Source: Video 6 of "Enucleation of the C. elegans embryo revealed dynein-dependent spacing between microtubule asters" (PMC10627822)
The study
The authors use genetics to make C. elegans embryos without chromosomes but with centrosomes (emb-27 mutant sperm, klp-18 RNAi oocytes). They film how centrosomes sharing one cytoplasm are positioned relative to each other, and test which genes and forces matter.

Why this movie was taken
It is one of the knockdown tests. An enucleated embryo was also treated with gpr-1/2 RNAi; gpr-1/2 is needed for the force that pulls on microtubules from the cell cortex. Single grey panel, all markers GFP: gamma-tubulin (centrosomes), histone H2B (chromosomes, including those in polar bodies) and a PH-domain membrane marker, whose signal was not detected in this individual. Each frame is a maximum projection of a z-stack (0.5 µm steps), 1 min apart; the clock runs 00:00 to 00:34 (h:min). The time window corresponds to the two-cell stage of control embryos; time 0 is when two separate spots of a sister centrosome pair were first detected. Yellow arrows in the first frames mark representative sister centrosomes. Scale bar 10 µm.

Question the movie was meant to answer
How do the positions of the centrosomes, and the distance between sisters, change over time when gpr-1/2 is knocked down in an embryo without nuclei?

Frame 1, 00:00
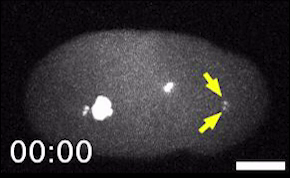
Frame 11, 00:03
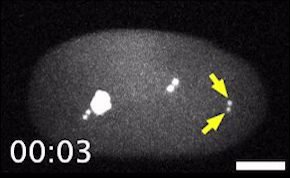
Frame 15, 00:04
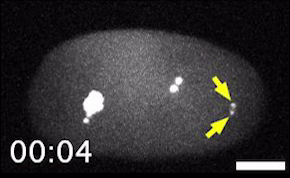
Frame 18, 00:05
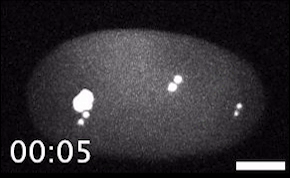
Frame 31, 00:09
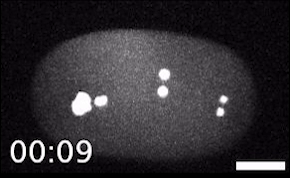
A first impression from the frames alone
Three pairs share one cytoplasm, but the extra-looking middle pair is ahead in maturation and separation. Seen: at 00:00 two outer pairs are faint and barely resolved, while the middle pair is already bright. It stays larger than the marked pair and bursts first. Established: one sperm normally supplies two pairs at this stage, and gamma-tubulin recruitment is driven by cytoplasmic mitotic kinases. Inference: centrosomes in a shared cytoplasm need not be in step. The middle pair could be older, could have kept material from the previous cycle, could have a different origin, or could sit in cytoplasm richer in maturation factors. A position effect is less complete as an explanation, because the third pair's bright centrosome grows nearly as large only by about 00:13. Saturation and depth limit size comparisons.

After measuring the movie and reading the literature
Three centrosome pairs, one starting brighter than others
In one worm embryo without nuclei, three centrosome pairs share a cytoplasm and one starts clearly brighter, but the two pairs that could be timed reach full brightness together, and the cause of the unequal start was not tested.

What could not be tested comes first. The movie starts after the bright pair is already bright, has no centriole or polarity marker, and is clipped, so the cause of the unequal start is untested. The claim of common timing rests on 2 of 3 pairs in 1 embryo.

Three centrosome pairs in one undivided cytoplasm are expected here. The emb-27 mutant sperm bring 1-4 centrosomes, as the source paper says and another paper notes. Fig 3A shows this very embryo.

The middle pair is brightest at the start. It carries at least 4.5 times the signal of the marked right pair (11.8 vs 2.6; 4.6 by clip-aware fit). The left pair lies between them, at about 7-8 against 13-15 for the middle pair, though glow from the polar body may raise it. So the first reader's statement that both outer pairs are equally behind is too simple.

Being brighter is not the same as being far ahead. The middle sisters are no farther apart at 00:00 (1.0 vs 1.1 µm), lead by about a minute up to 11 min, and enter fast separation about a minute before the right pair. Middle and right pairs reach 90% of their plateau at the same time, near 10.8 min, and the right pair fades first. A delay of several minutes is therefore unlikely. A lead of about 2 min combined with a brightness difference cannot be excluded: it fits the clip-aware curves about as well as equal timing with more starting material (relative error 0.083 vs 0.076), although the raw sums favour the latter (0.132 vs 0.063).

Two ordinary explanations lead. One is leftover or early PCM: in gpr-1/2(RNAi), PCM was reported to reappear early (PMC5829501), and at the end of this movie four of six centrosomes keep unequal remnants (8.0, 4.2, 2.9, 1.7). The movie stops before we learn whether the brightest then leads. The other is position: posterior cytoplasm normally lags by about 2 min, and the right pair is weakest throughout, but the left pair should then lead and does not. Centriole origin and optical depth remain open.

Of four other two-cell movies, one (V7) starts with one pair clearly brighter, and that pair does not stay ahead. V4 and V9 show milder stagger by eye, and V8 cannot be judged.

The unequal start is real in this embryo, the pair count is explained, and the longer lead in maturation and separation is not supported. Interest is low to moderate.

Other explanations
1. Position in polarised cytoplasm. About 25%. FOR: P1 normally lags AB by about 2 min and PLK-1 is anterior-rich (review); a 2-min shift with scaling fits the clip-aware curves; the right pair is weakest throughout and the left pair is above it. AGAINST: the left pair, at the far end, is below the middle pair, so a simple gradient is not enough. Which end is anterior is inferred, and no polarity marker is present.

2. Middle pair truly several minutes ahead in its cycle. About 10%. FOR: its starting level is reached by the right pair only at about 6 min; best raw shift 4.5 min. AGAINST: equal sister distance at 00:00, common plateau time, shift model fits raw data worse. That the right pair fades first also speaks against it.

3. Different centriole age or composition from mutant sperm. About 15%. FOR: extra centrioles documented. No direct evidence for or against; needs a centriole marker.

4. Depth, projection and clipping as the main cause. About 15%. FOR: single centrosomes dim strongly (1.3 beside a bright partner at 18 min); z range is about 30-35 µm; local background is 107 vs 68; clipping changes the apparent curve shape. AGAINST: the ratio changes with time, which fixed attenuation would not give, though movement in z could.

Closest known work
Nearest opened: PMC5829501 (passages). gpr-1/2(RNAi) PCM is detectable much sooner in the next cycle, attributed to a persistent layer; posterior PCM disassembles faster than anterior in wild type. Same: loss of cortical pulling, early PCM. Differs: GFP::SPD-5, nucleated embryos, no comparison between pairs sharing one cytoplasm. Left as new: only that pairs in one cytoplasm begin a cycle several-fold unequal, in one embryo.
PMC10627822 (source, opened): explains extra pairs and implies stagger; brightness not analysed.
PMC3722485 (passages): emb-27 sperm deliver extra centrioles.
PMC7859328 (review, passages): AB/P1 asynchrony and PLK-1 asymmetry, in separate cells.
Not opened: PMC11839165 (model of centrosome size in a shared pool), PMC6684319 and PMC7147112 (PCM inactivation). Kondo & Kimura 2019, cited by the source for centrosome number, was not found by search.

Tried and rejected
1. First tracker merged the middle sisters (dM = 0); discarded, hand-checked seeds used.
2. A constant additive offset (9-13 x1000) was not robust to clipping: in the fit the difference grows from 11 to 64. Not claimed.
3. 'Both end pairs equally faint' was withdrawn: the left pair is intermediate. This weakens the argument against an anterior-posterior effect.
4. 'Not a shifted curve' was narrowed: supported in raw sums, undecided in the clip-aware fit.
5. V7 as support for carry-over was withdrawn: the arrow pair is brightest at 0-5 min, but the bottom pair reaches 13.3-14.9 by 7-8 min against 9.8 and 5.9 for the upper group at 8 min, and the two upper pairs meet at 6-7 min so identity is uncertain. The fainter pairs are blurred, so depth may contribute.
6. Full left-pair time course failed: it merges with the polar body, and its members overlap later.
7. V9 threshold counts spoiled by membrane signal.
8. Fits for the top centrosome after 16 min (sigma about 4) are unreliable.

